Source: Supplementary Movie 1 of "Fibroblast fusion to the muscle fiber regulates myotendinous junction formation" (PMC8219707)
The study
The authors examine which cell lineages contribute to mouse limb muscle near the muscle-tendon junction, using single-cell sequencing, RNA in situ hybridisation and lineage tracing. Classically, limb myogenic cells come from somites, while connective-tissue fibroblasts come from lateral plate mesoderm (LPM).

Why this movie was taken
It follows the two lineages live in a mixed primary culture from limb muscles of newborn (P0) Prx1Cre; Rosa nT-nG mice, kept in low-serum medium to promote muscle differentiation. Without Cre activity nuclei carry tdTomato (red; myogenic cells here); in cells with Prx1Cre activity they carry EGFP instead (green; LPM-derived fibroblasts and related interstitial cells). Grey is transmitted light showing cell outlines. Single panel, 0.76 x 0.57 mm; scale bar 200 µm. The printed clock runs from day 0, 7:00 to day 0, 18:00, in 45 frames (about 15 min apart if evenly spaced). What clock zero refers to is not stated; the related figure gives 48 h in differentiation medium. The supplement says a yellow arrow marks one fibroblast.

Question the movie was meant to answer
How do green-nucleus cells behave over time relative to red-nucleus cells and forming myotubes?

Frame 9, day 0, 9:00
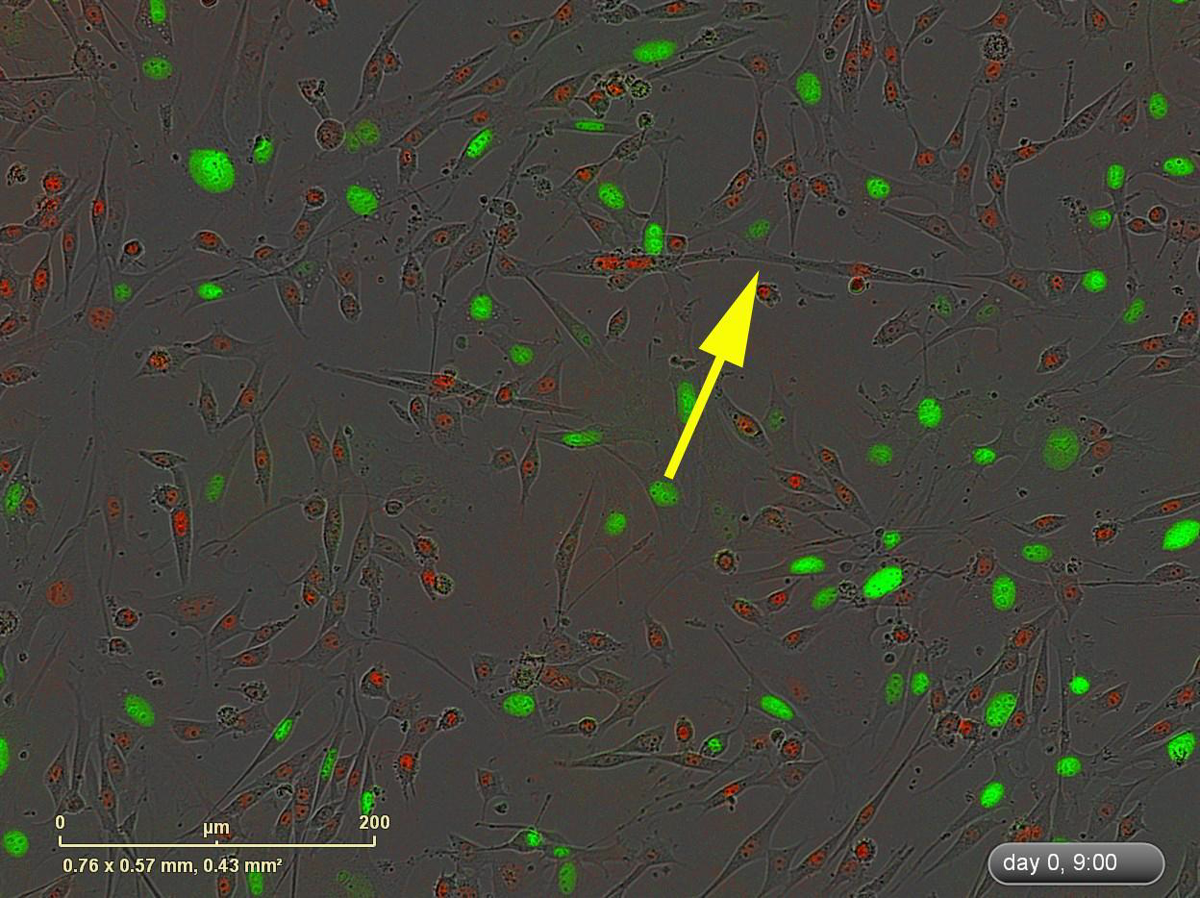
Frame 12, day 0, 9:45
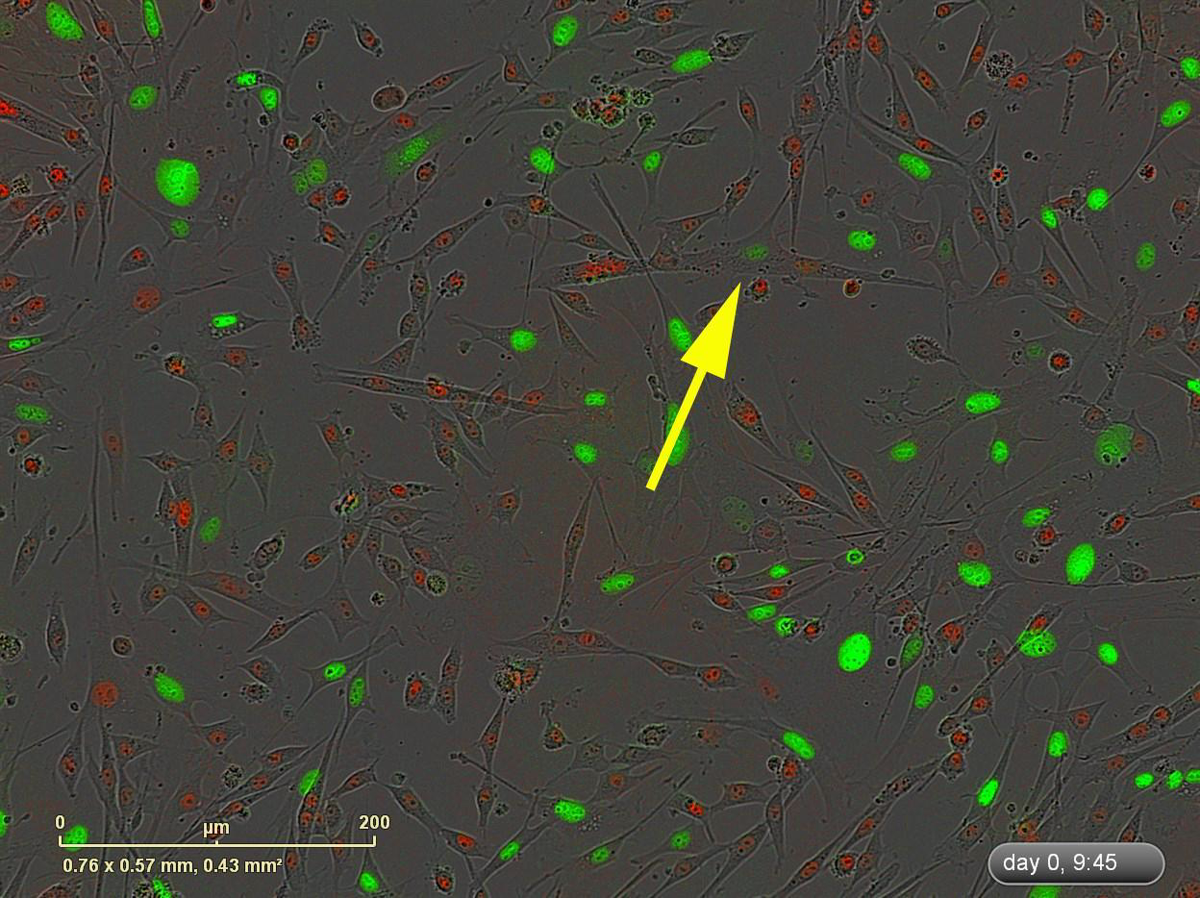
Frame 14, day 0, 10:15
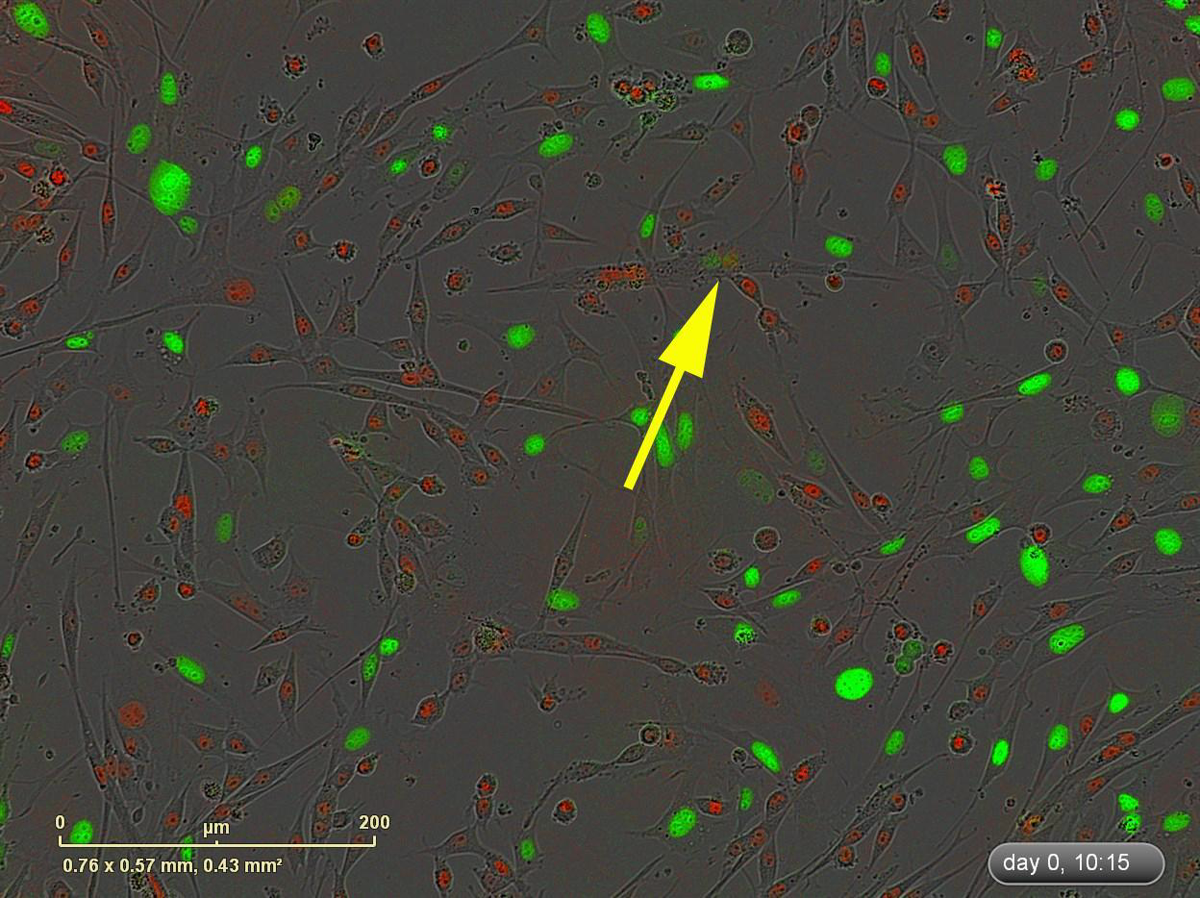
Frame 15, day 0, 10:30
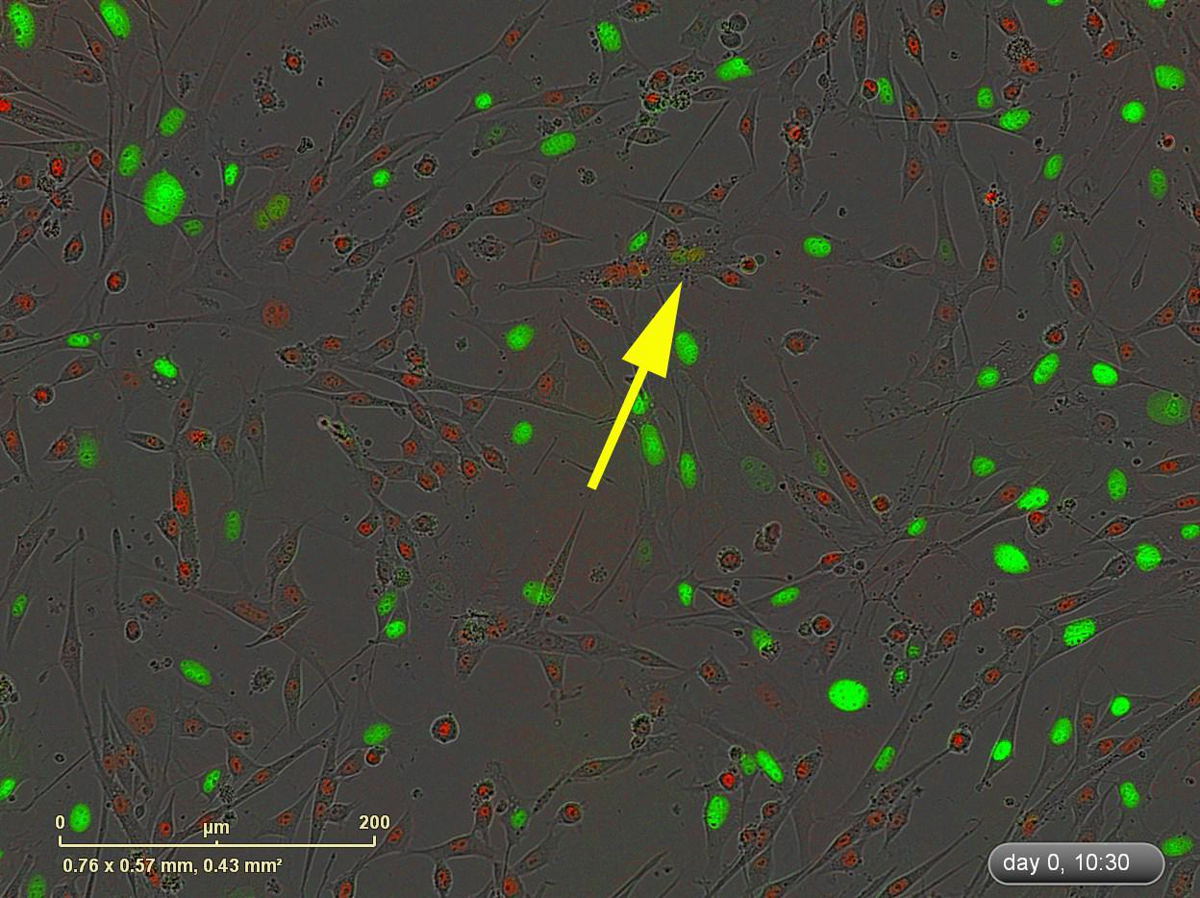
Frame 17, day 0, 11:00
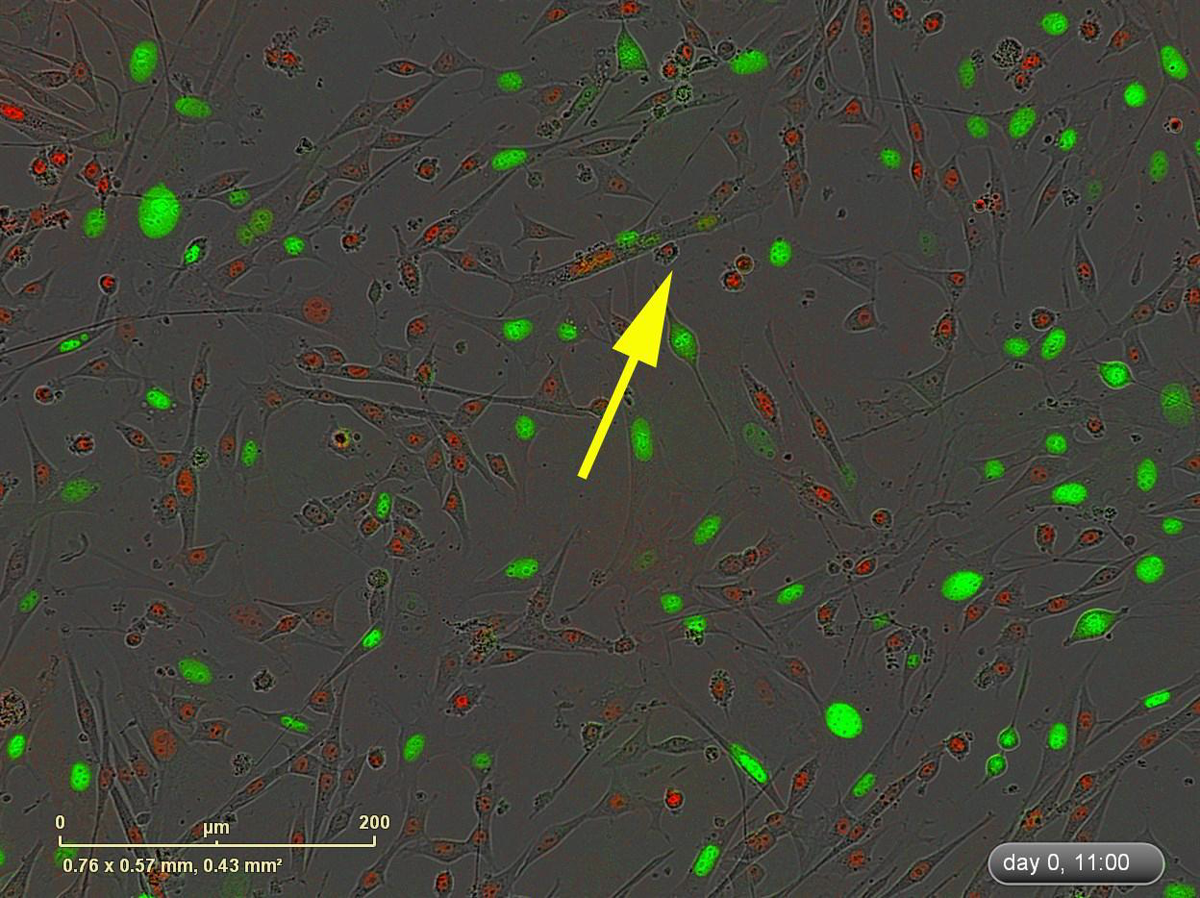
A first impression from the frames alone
Reporter exchange is two-way but staggered: the host nucleus gains EGFP well before the entering nucleus gains tdTomato. The notes measure the nearest fibre nucleus rising in EGFP share from about 0.17 (9:00) to 0.30 (9:45) while still about 30 µm from the LPM-derived nucleus. The arrowed nucleus shows clear tdTomato gain only at 10:30, when its EGFP share falls from about 0.78 to 0.63 in 15 min. Shared cytoplasm explains both directions, but not obviously the lag of about 45 min. tdTomato is a tandem dimer, about twice the mass of EGFP, so slower release from nuclei or slower maturation is one possible cause. Another is a brief narrow fusion pore that passes the smaller protein first. The steep 15-min drop looks more like redistribution of existing protein than new synthesis. This reading is inference, and the two nuclei could have been confused while touching.

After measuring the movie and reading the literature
Colour-swap delay after cell fusion not established
When one green-nucleus connective-tissue cell joined a red-nucleus muscle fibre, the nuclei exchanged colours in both directions, but the reported 45-minute delay rests on a single event and is what a weaker, noisier red signal would give even with no delay.

The tests that would settle the claim (raw channels, minute-scale sampling, a membrane marker, size-matched reporters, more events) cannot be run on this file. In the only fusion whose start is visible (1 of 1), colour moves both ways; a 45-min stagger is not established (0 of 1).

A weakly green, lateral-plate-derived cell joins a red-nucleus myotube. The right-hand host nucleus rises from an EGFP share of 0.16 at 9:00 to 0.33 at 9:45 and 0.58 at 10:45. After crosstalk correction the gain is clear from frame 12 (z 3.8). It is not stray light: the midpoint and the mirror point on the donor's far side carry no green. The donor nucleus later carries tdTomato.

The stagger leaned on a sudden fall in donor EGFP share at 10:30. A separate red-nucleus cell lies beside the donor then, and the donor half facing it has more than twice the red of the far half (41.7 versus 19.1). At 11:00 the share is back at its 10:15 value, 0.71. This does not explain everything: at 10:45 red is even across the donor, so overlap is only part of the account. Later donor red swings from frame to frame.

By one common threshold, host green appears at frame 12 and donor red at frame 14: 30 min. Donor red ends at only a quarter to a third of host green. Giving both reporters identical kinetics, these amplitudes and realistic noise produced median false lags of 15-45 min, and 30 min or more in 47-90% of runs. A direct fit prefers about -7 min with all frames, or 22-37 min without the contaminated two, when everything tested up to 75 min is accepted. A small real lag is therefore possible, neither shown nor excluded.

The best account is one shared cytoplasm with re-import of nuclear proteins; this mechanism is inferred, as are any roles for protein size or a narrow pore. No repeat exists: both other movies are fixed renderings, and 0 of 2 other mixed groups show their start.

The paper shows this event in Fig. 3c, and Fig. 4c already shows a fused myotube with both reporters in its nuclei and EGFP graded along it. The passages read do not discuss exchange or timing; the supplementary figures were unavailable. Bicolour nuclei after fusion are also known in a fungus. Nothing new remains beyond a lag that these data cannot support.

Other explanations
1. Slower tdTomato (size, retention, maturation) or a pore passing EGFP first. For: host f12, donor f14; trimmed fit leans positive. Against: zero lag fits as well; n = 1; no pore or membrane is visible; size never varied. About 12%.
2. A real lag from geometry or pool size: donor red must come from nuclei first 55-70 µm away. For: left host nuclei change later. Not separable from 1 here. About 20%, overlapping the main reading.
3. Identity swap during contact (f13-15). Against: the right-hand nucleus is redder throughout in 4 of 5 frames f13-17 by a clear margin and slightly so at f16 (R 28/40/42/35/36 versus 14/16/27/31/13). f16 is close (35 versus 31). About 10%.
4. Host green is stray light. Rejected by midpoint and mirror points. Under 3%.
5. Late Cre switching in the host. The paper states that sorted red-only cultures do not switch (the supplementary figure could not be opened). Under 3%.

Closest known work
PMC8219707 (opened, source; nearest): Fig. 4c'' already shows both reporters in nuclei of one fused myotube; no kinetics. What would be left as new is only the order and lag, which this movie does not establish.
PMC9720127 (opened): H2B-eGFP and H2B-mCherry fungal strains; both colours in the same nuclei after fusion, used as proof of shared cytoplasm. Differs: organism, histone tags, no order in time.
PMC8219714 (opened): companion paper on fibroblast-derived limb muscle nuclei; cites heterokaryon reprogramming; no reporter-exchange timing in the passages read.
PMC3200330 and PMC13055465 (openings only, not opened): muscle heterokaryons; spatially restricted dystrophin.
None of 10 searches returned a paper on a size-dependent lag between nuclear reporters after myotube fusion; the search sees titles and abstracts only.

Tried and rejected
Stray light as the source of host green: rejected (midpoint; true mirror point, a check, replacing a misplaced control). Yellow arrow: masked, no overlap with the measured nuclei. Display crosstalk: fitted and removed. Aperture 4-12 px: host green clear at about f12; donor red first clear at f13 or later. Passing red cell: supported at f15 by nuclear halves, not at f16, so it is only part of the explanation. Identity swap: not favoured. Second timed event: none.

